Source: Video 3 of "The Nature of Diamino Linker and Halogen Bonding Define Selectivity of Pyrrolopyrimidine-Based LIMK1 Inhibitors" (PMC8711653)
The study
The authors synthesise analogues of a known pyrrolopyrimidine inhibitor of the LIM-domain kinases LIMK1 and LIMK2, which phosphorylate the actin regulator cofilin. They measure kinase inhibition, dock the compounds in silico, and test them on cultured cells.

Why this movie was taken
It belongs to the scratch assays. A confluent layer of C6 cells in a 24-well plate was scratched through the middle to make an artificial wound, and the cells were then filmed. The assay covered untreated cells and cells given compound 1, 22, 23, 24, 25 or 26. Neither the caption nor the frames say which condition this file shows, and the dose is not given. Single panel, phase contrast, x10 objective, no fluorescent marker; grey levels show cell outlines only. The paper states one image every 10 min for 24 h at 37°C and 5% CO2; the file has no printed clock or scale bar, and its frame count does not match that schedule exactly.

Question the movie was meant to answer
How do the cells on either side of the scratch behave over time in this condition?

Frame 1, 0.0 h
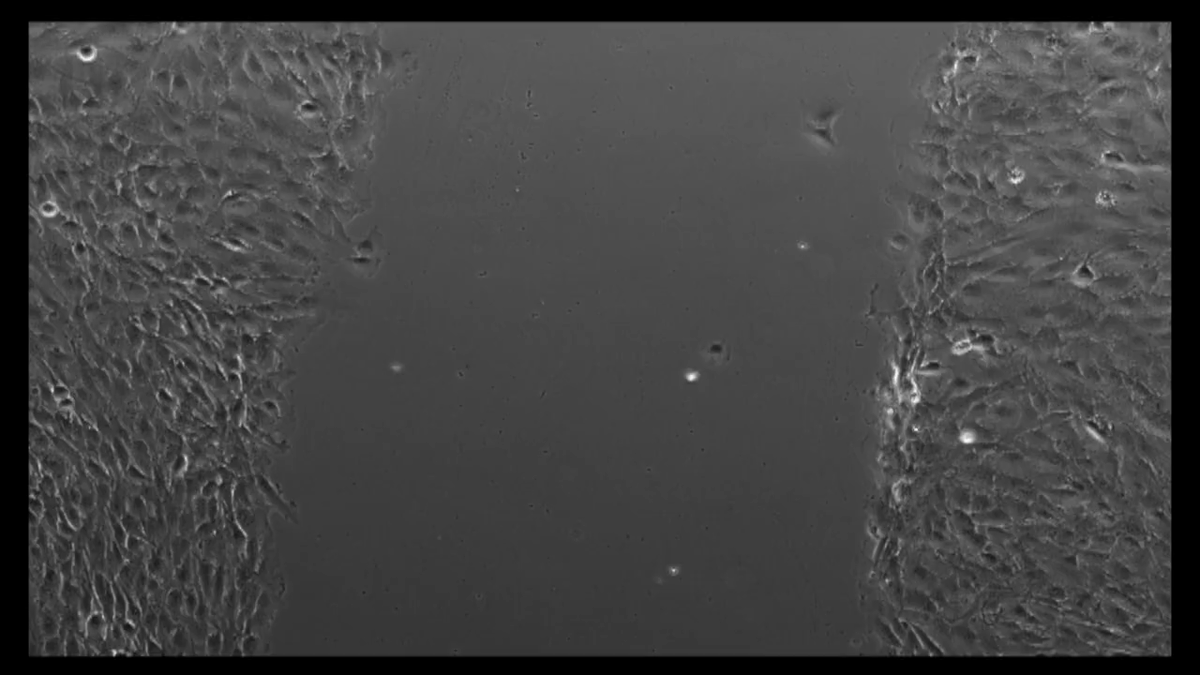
C6 cells, a rat glioma line, have just lost their neighbours along a scratch through a confluent sheet, so cells on both sides now face free substrate. Cells at such an edge normally polarise toward the space, push out actin-driven lamellipodia, grip through new adhesions and pull their rear forward. Glioma cells tend to do this as loosely connected individuals rather than as a tight epithelial sheet. Protrusion depends on filament turnover: cofilin severs and disassembles old actin filaments, and LIMK1/2 switches cofilin off by phosphorylating it. Inhibiting LIMK should leave more cofilin active; in human glioblastoma lines one LIMK inhibitor reduced migration and increased adhesion (PMC4253441). The condition here is unknown, so the movie can show behaviour but not assign it to a drug.

At this moment the cells have barely begun to respond. Both sheets are dense, with spindle-shaped and polygonal cells packed side by side, and few broad protrusions reach into the gap. Along part of the right margin the cells are crumpled and phase-bright, probably torn or folded back by the scratching tool. In the upper gap, near the right sheet, what look like two spread cells lie pressed together, probably left attached by the scratch. The few rounded, bright cells on the sheets could be dividing, dying or loosely attached; a single frame cannot tell.

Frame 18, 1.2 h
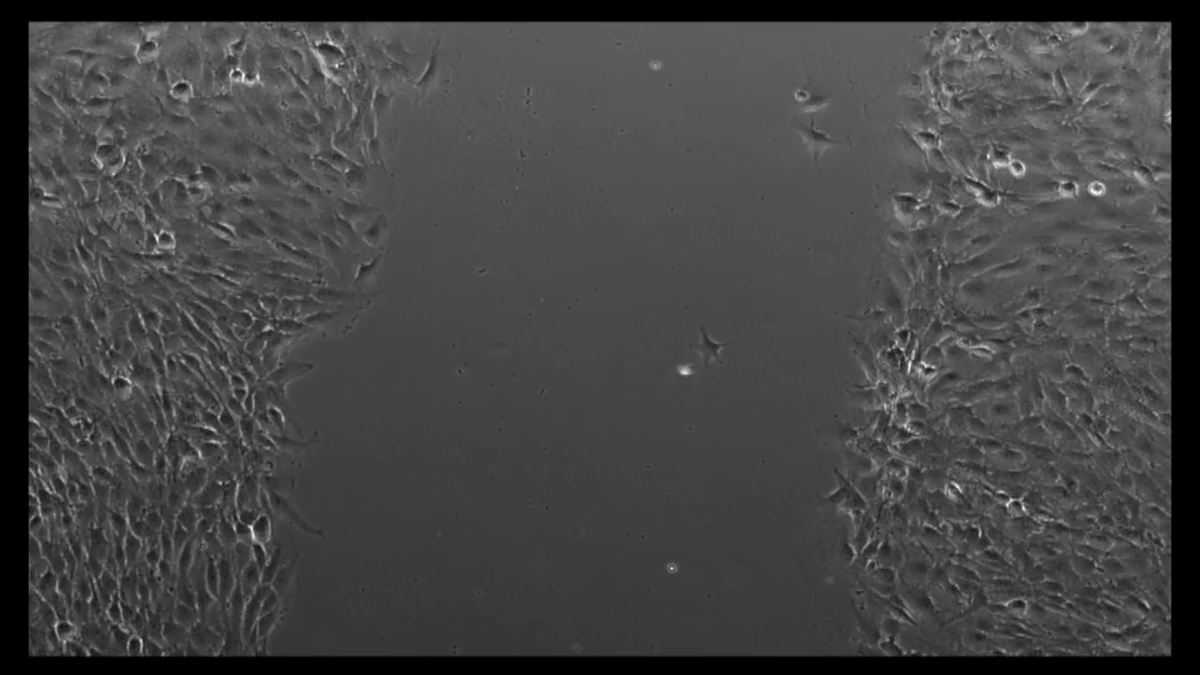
The edge cells have polarised into the wound and both margins are already advancing. On the left, several extend tapered processes onto bare substrate, and on the lower right spiky cells lean out beyond the margin, so the open area falls by about 7%. The crumpled right-edge cells gradually loosen and spread, so many survived the scratch. Actin-driven protrusion and new adhesions probably underlie both changes.

In mid-gap, a small compact body flattens into a star-shaped cell, showing that the substrate supports attachment without neighbours. The two spread cells in the upper gap move apart, each now clearly separate, while a small bright round body sits on the upper one from about 0.3 h; it may have settled there from the medium.

Inside the right sheet, one rounded cell becomes a two-lobed pair by 0.4 h and then flattens, most likely a division. Some of the early rounded cells were therefore probably mitotic, so proliferation may add to closure.

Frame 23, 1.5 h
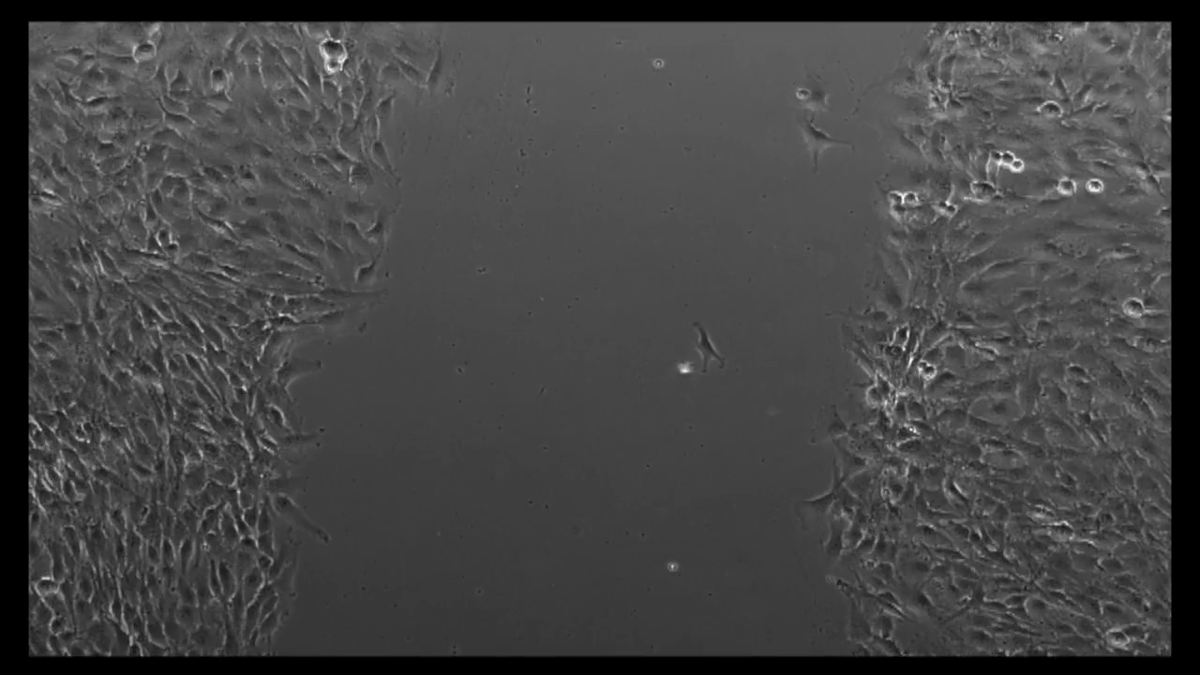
Cell division is the most obvious activity over these twenty minutes, while the wound edges keep advancing at their earlier pace, covering another 2-3% of the open gap. In the left sheet, one rounded cell becomes a small two-lobed pair by 1.4 h that loses its bright outline by 1.5 h. At the right margin, a rounded cell ends as two adjoining lobes, and another near the top of the left sheet also looks two-lobed. These are probably divisions, since C6 cells normally round up for mitosis and respread afterwards. Other cells round up in the right sheet as some on the left flatten, so rounding is mostly transient. Two small bright round cells on the right, present since the start, persist and could be arrested, dying or loosely attached.

At the edges, the spiky lower-right cell lengthens a process into the gap, and left-edge cells keep their tapered extensions. The mid-gap star-shaped cell becomes more elongated, probably by retracting some processes and stabilising others as it polarises, but has barely travelled. Protrusion is thus already turning into advance at the edges, where cells have a sheet behind them, but not in the isolated cell.

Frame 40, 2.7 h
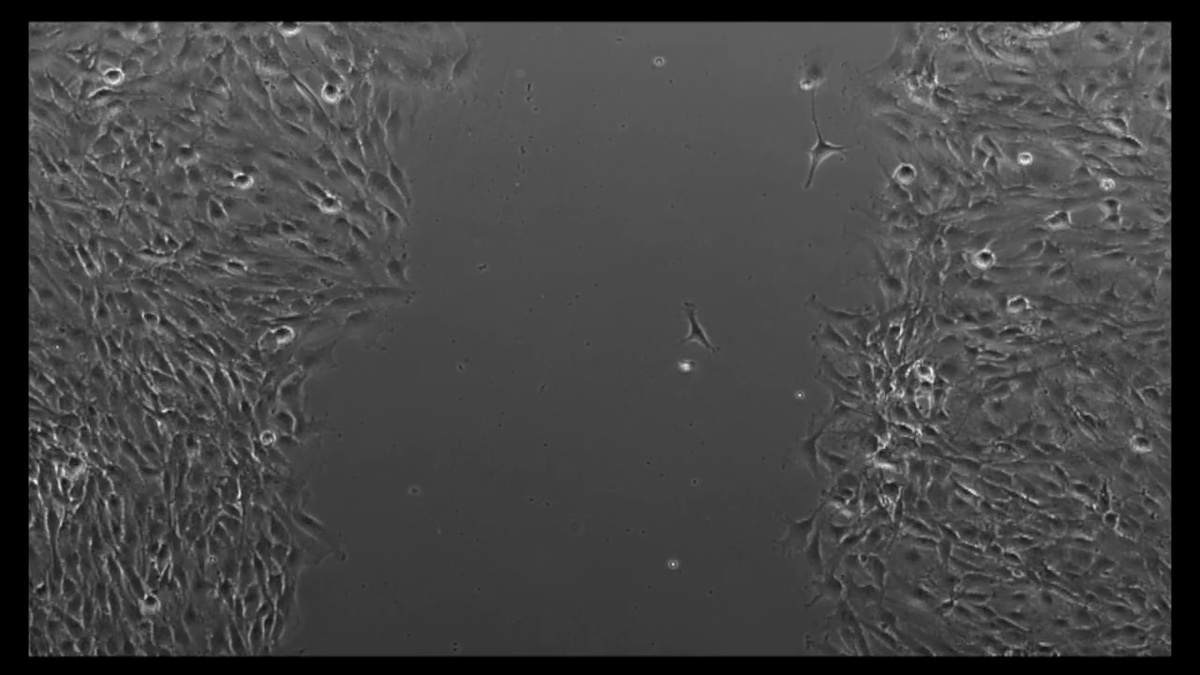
Both edges advance steadily but unevenly, as single cells rather than as a continuous sheet, and the gap loses another 7% of its area. The left sheet's pointed tongue reaches a little farther, with its cells aligned toward the gap. On the right, the once-crumpled cells fan out over bare substrate and the spiky cell below leans farther in. This probably reflects repeated protrusion and new adhesion, with cell bodies following, but most of the wound remains open.

Division continues alongside. At the bottom of the right margin, a cell rounds up at about 1.9 h, is two-lobed at 2.3 h and has flattened by 2.5 h, a typical mitotic sequence. Edge cells can therefore divide, though this pauses their crawling. In the right sheet, a rounded neighbour of one of the two persistent bright cells flattens by 1.8 h, but the two themselves stay small, round and bright, so arrest, death or weak attachment remains likely for both.

In the upper gap, the lower of the two separated cells keeps a long thin process running up to its companion, either outgrowth or a tether drawn out as they parted. The mid-gap cell stays elongated and moves only slightly, so polarity alone has not yet given sustained migration.

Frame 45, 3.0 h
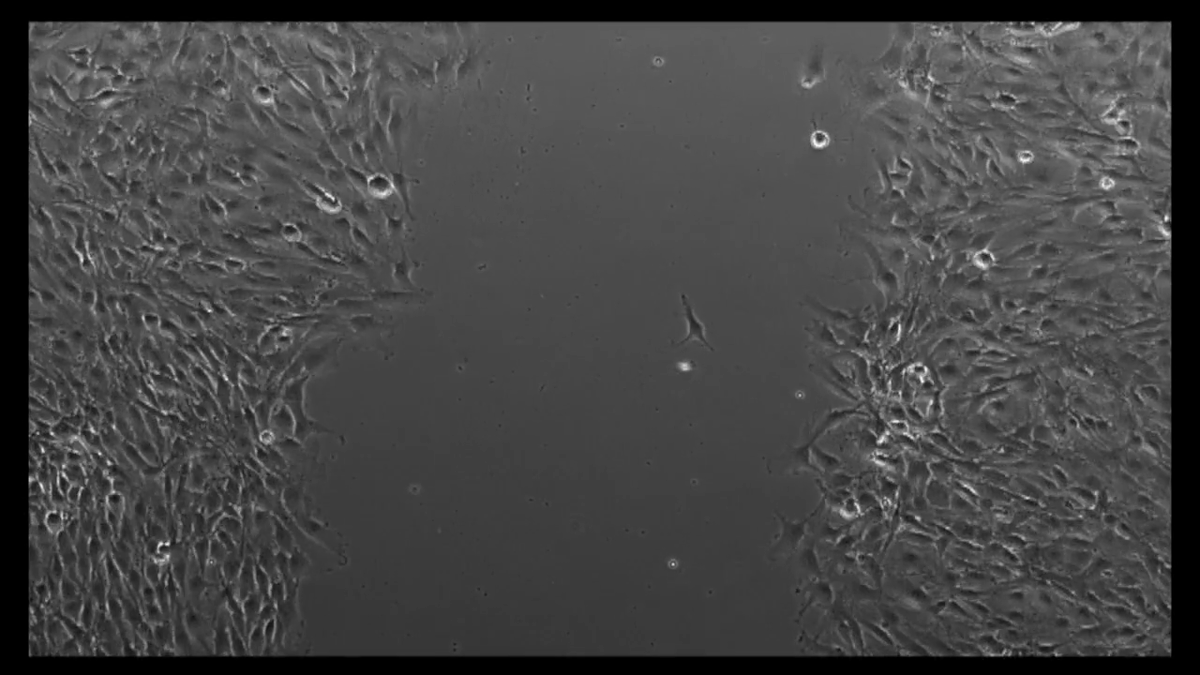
Mitotic rounding now appears even in cells free of the sheet, while the edges keep moving at their usual pace. The lower of the two cells in the upper gap pulls in its long arms and becomes a bright sphere by about 2.8 h, within one 10-min step, and is still round at 3.0 h with a thin fibre left along the path of its upper arm. It is probably entering mitosis, dismantling adhesions and tensing its actomyosin cortex, though detachment or death would look similar until it divides or respreads.

A cell near the left margin and one at the lower right margin also round up. In the upper left sheet, a rounded cell becomes two touching spheres and no bright pair remains there at 3.0 h, so it probably divided. Other rounded cells flatten on both sides. In HeLa cells, LIMK1 phosphorylates cofilin during mitosis and helps stabilise the rounded cell's cortical actin (PMC10570125), so this pathway could affect rounding as well as crawling.

The left tongue extends slightly. The mid-gap cell reshapes its processes but hardly travels.

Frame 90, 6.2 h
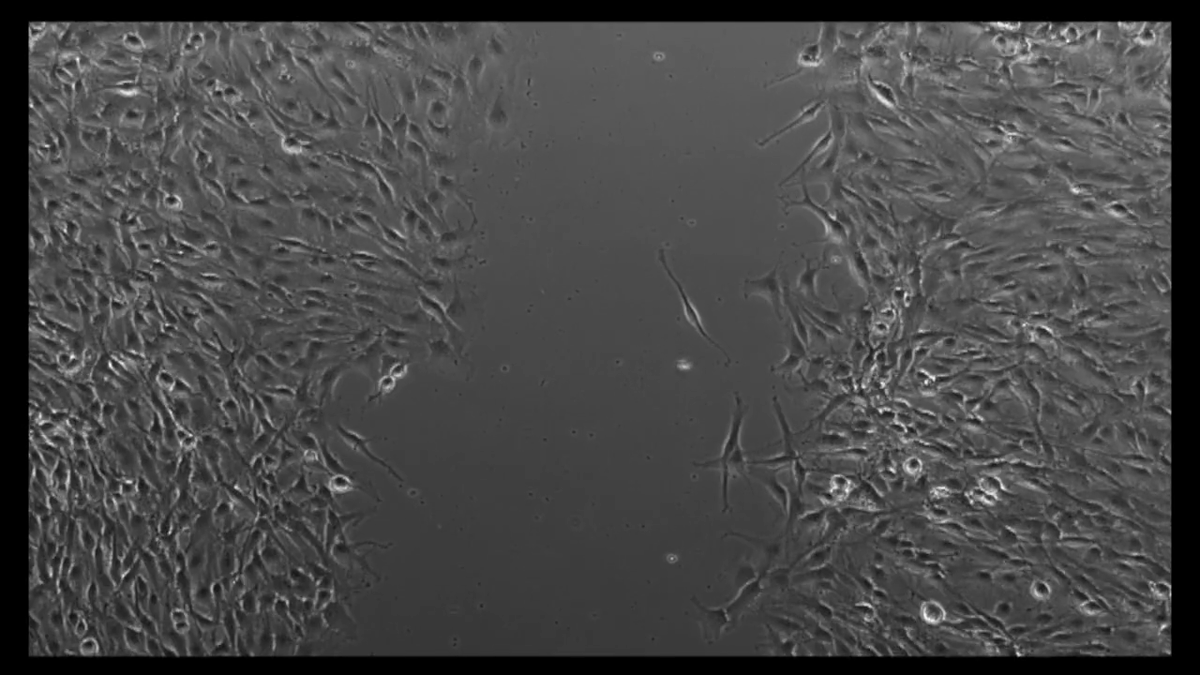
Both edges have advanced without a change of pace, and the open gap has shrunk by about a quarter since 3.0 h. On the left, cell bodies follow their protrusions, so the upper margin moves forward as a loose front. On the right, spiky, multi-armed cells move ahead of the sheet with few lateral contacts, while cells behind align toward the gap. Actin protrusion is probably coupled to adhesion turnover and rear retraction throughout.

The upper gap cell's rounding was mitosis: the sphere is two-lobed at about 3.3 h, and by 3.6 h two daughters have flattened side by side, one regrowing along the thin fibre the mother had left. By about 4.9 h both are slender and send parallel processes into the gap, so division here turns one leader into two. On the underside of the left tongue, a cell spread at 5.7 h rounds up and is a bright, two-lobed pair at 6.2 h, probably another leader dividing. Bright pairs also appear and flatten within the left sheet, so proliferation continues as cells migrate.

The mid-gap cell passes from a three-armed shape to a long bipolar spindle but travels little. With an arm at each end, it probably pulls against itself, whereas edge cells have a free side to follow.

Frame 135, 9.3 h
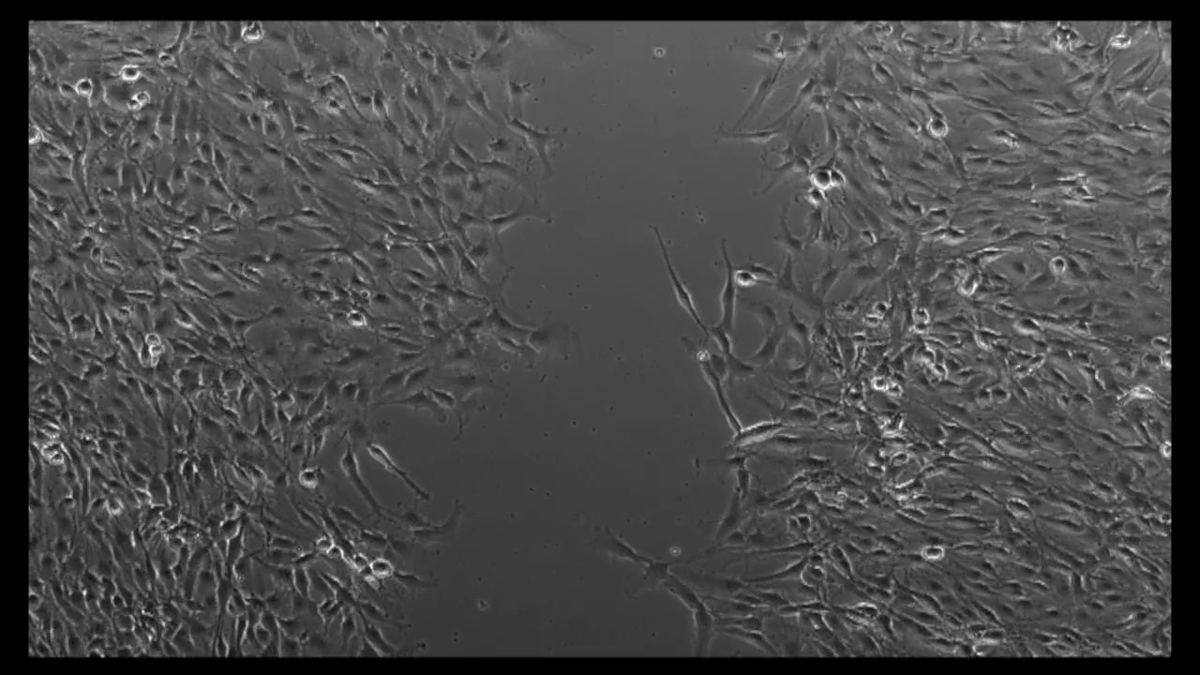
Both edges keep advancing at the pace held since the start, and the open gap loses nearly another third of its area. The left upper margin and tongue move as a loose front, with tapered and fan-like cells ahead. On the right, sparse leaders go first and aligned cells follow; the lowest leader sends a branched arm far into the gap. Sustained cycles of protrusion, adhesion and rear release probably drive this.

The mid-gap spindle is still almost stationary, but by about 8 h right-edge cells stretch out to it, and together they form a chain along the front. The sheet is therefore reaching the pioneer rather than the reverse. Touching cells may guide one another, but phase contrast cannot show junctions.

Leaders keep dividing as the front moves. The bright pair under the left tongue flattens by 6.6 h, supporting division; the cell at the tongue's tip then rounds up at 6.6 h, is two-lobed at 6.9 h and has respread by about 7.3 h, and a cell at the upper left edge goes from round at 7.6 h to two-lobed at 8.0 h and flat soon after. Paired cells also appear and flatten in the right sheet. One rounded cell there persists from 7.7 to 9.3 h and may be delayed in mitosis or dying.

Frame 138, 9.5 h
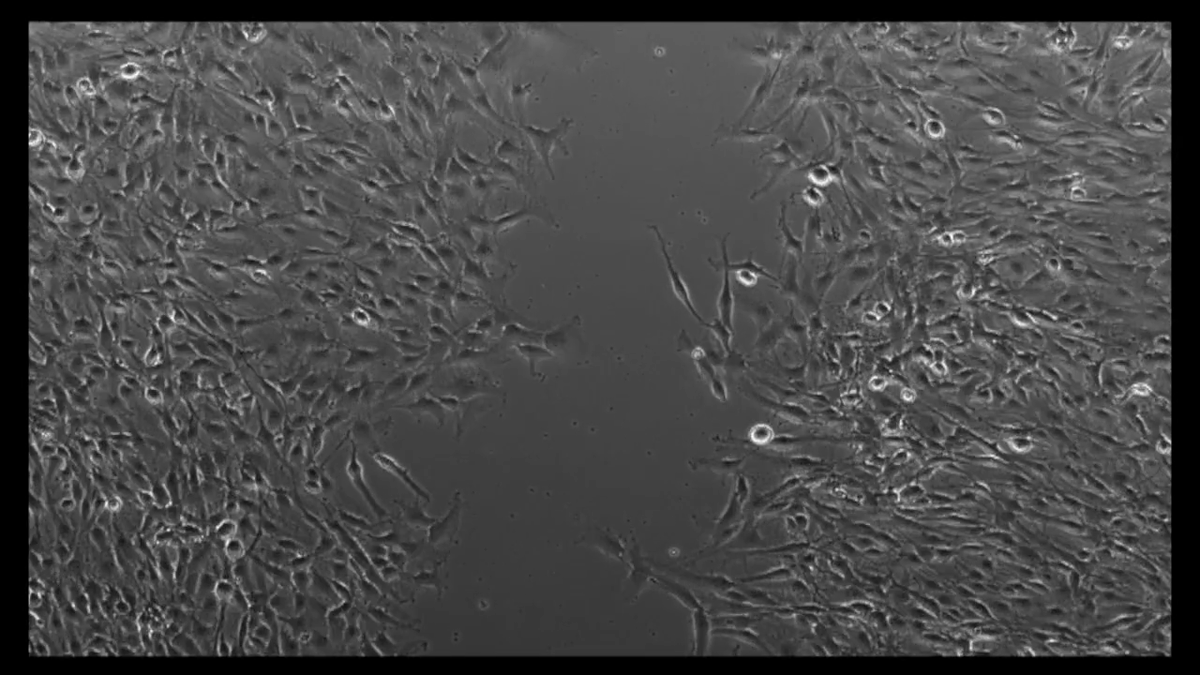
Mitosis is probably beginning to break up the chain of cells along the right front. A stretched cell at the chain's lower end rounds into a bright sphere by the next frame and stays round. The slender cell above it still reaches toward it at 9.4 h, but by 9.5 h has pulled in that lower end and become shorter and thicker. One explanation is that rounding loosened the neighbour's hold, letting contractile actomyosin retract the process; the slender cell may equally have released on its own. Division of the sphere has not been seen.

Behind the left edge, a cell round until 9.4 h is two-lobed by 9.5 h, consistent with division. Bright cells below it flatten, while a two-lobed bright body in the right sheet resolves into two separate round cells. Several changes fall in the first step, so their speed is uncertain.

Net closure is small: the left tongue's leader spreads a broader, fan-like front, probably a lamellipodium, a little farther into the gap.

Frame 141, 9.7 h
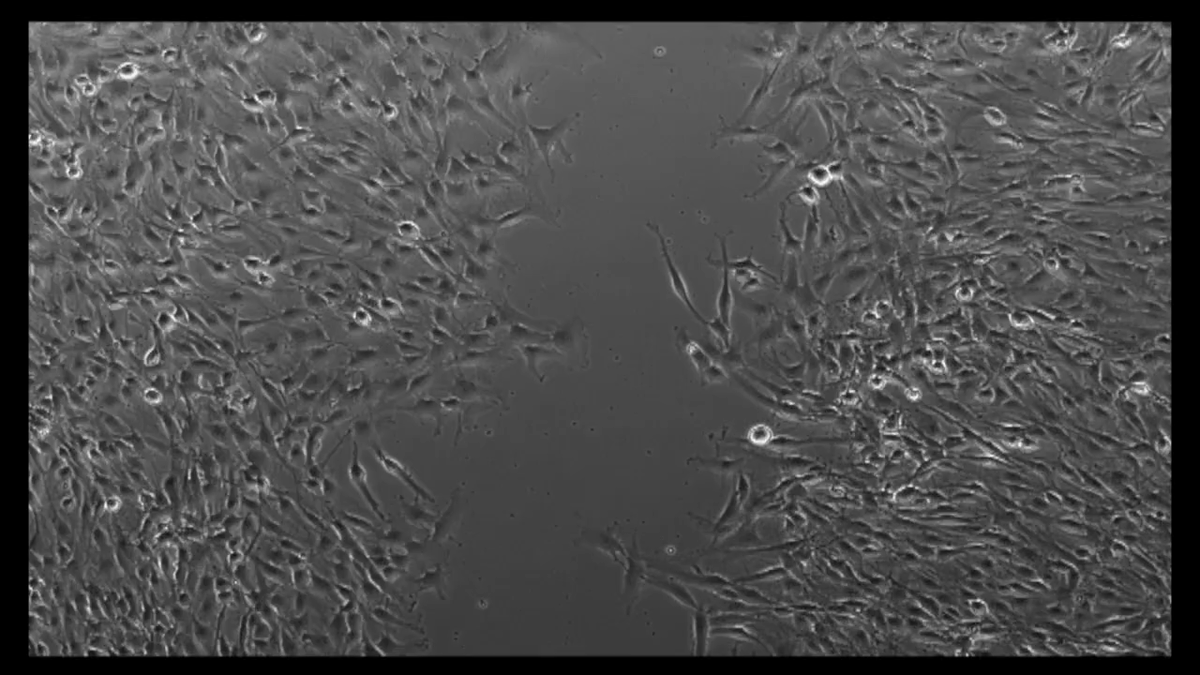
Cells are rounding and respreading all along both margins, which in this single 10-min step is easier to see than the edges' own small advance. Beside the slender pair at the right front, a bright cell that was round and then elongated loses its halo and becomes two dark, adjoining bodies, probably daughters rebuilding adhesions after mitosis. A round cell in the upper right sheet and several in the lower left sheet also flatten, while new cells round up in the upper left sheet. Deeper in the left sheet, one small bright cell is now two adjoining bodies, consistent with division. These changes all fall in one step, so their order is unknown.

The sphere at the lower end of the right chain stays round and undivided. Its former neighbour shortens further, away from it, consistent with continued actomyosin retraction after losing its hold, as cells from the sheet reach toward it. The left tongue's fan becomes thinner and slightly broader, and the open gap shrinks by about 2%.

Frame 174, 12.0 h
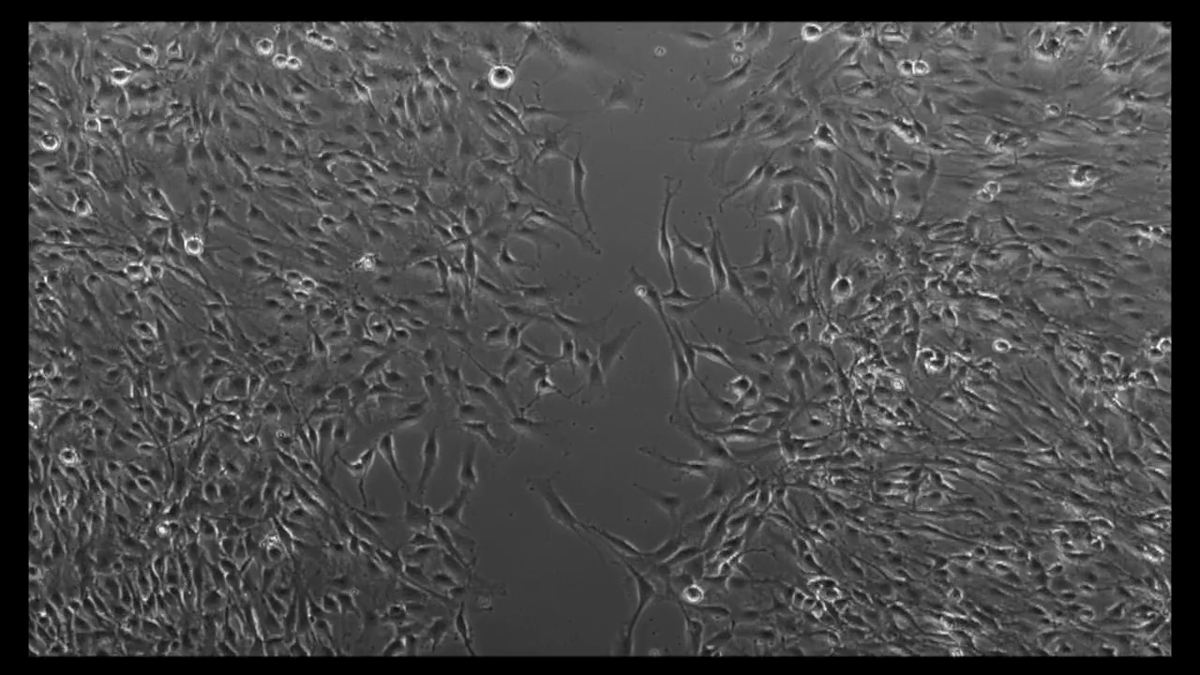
Both edges now reach across the gap and nearly meet at its middle, where slender cells of the right chain lie just short of the left tongue. I see no secure contact. Advance is still carried by individual leaders: a spindle cell moves ahead of the upper left margin, the lowest right leader sends its arm farther across, and cells fill in behind. Protrusion, adhesion and rear release probably continue as before, with the gap still widest at the bottom.

The left tongue's fan-shaped leader rounds up by 10.8 h, is a bright two-lobed pair by 11.2 h and has flattened by 11.6 h, so a leader probably divides at the tip without the front collapsing. Spread cells then occupy that tip, so division there may feed the advance. The sphere below the right chain loses its roundness by 10.4 h, so it was viable, though daughters cannot be resolved. Another right-edge cell becomes two-lobed by 11.6 h. A cell at the upper left edge stays round from 11.2 to 12.0 h, its outcome unknown.

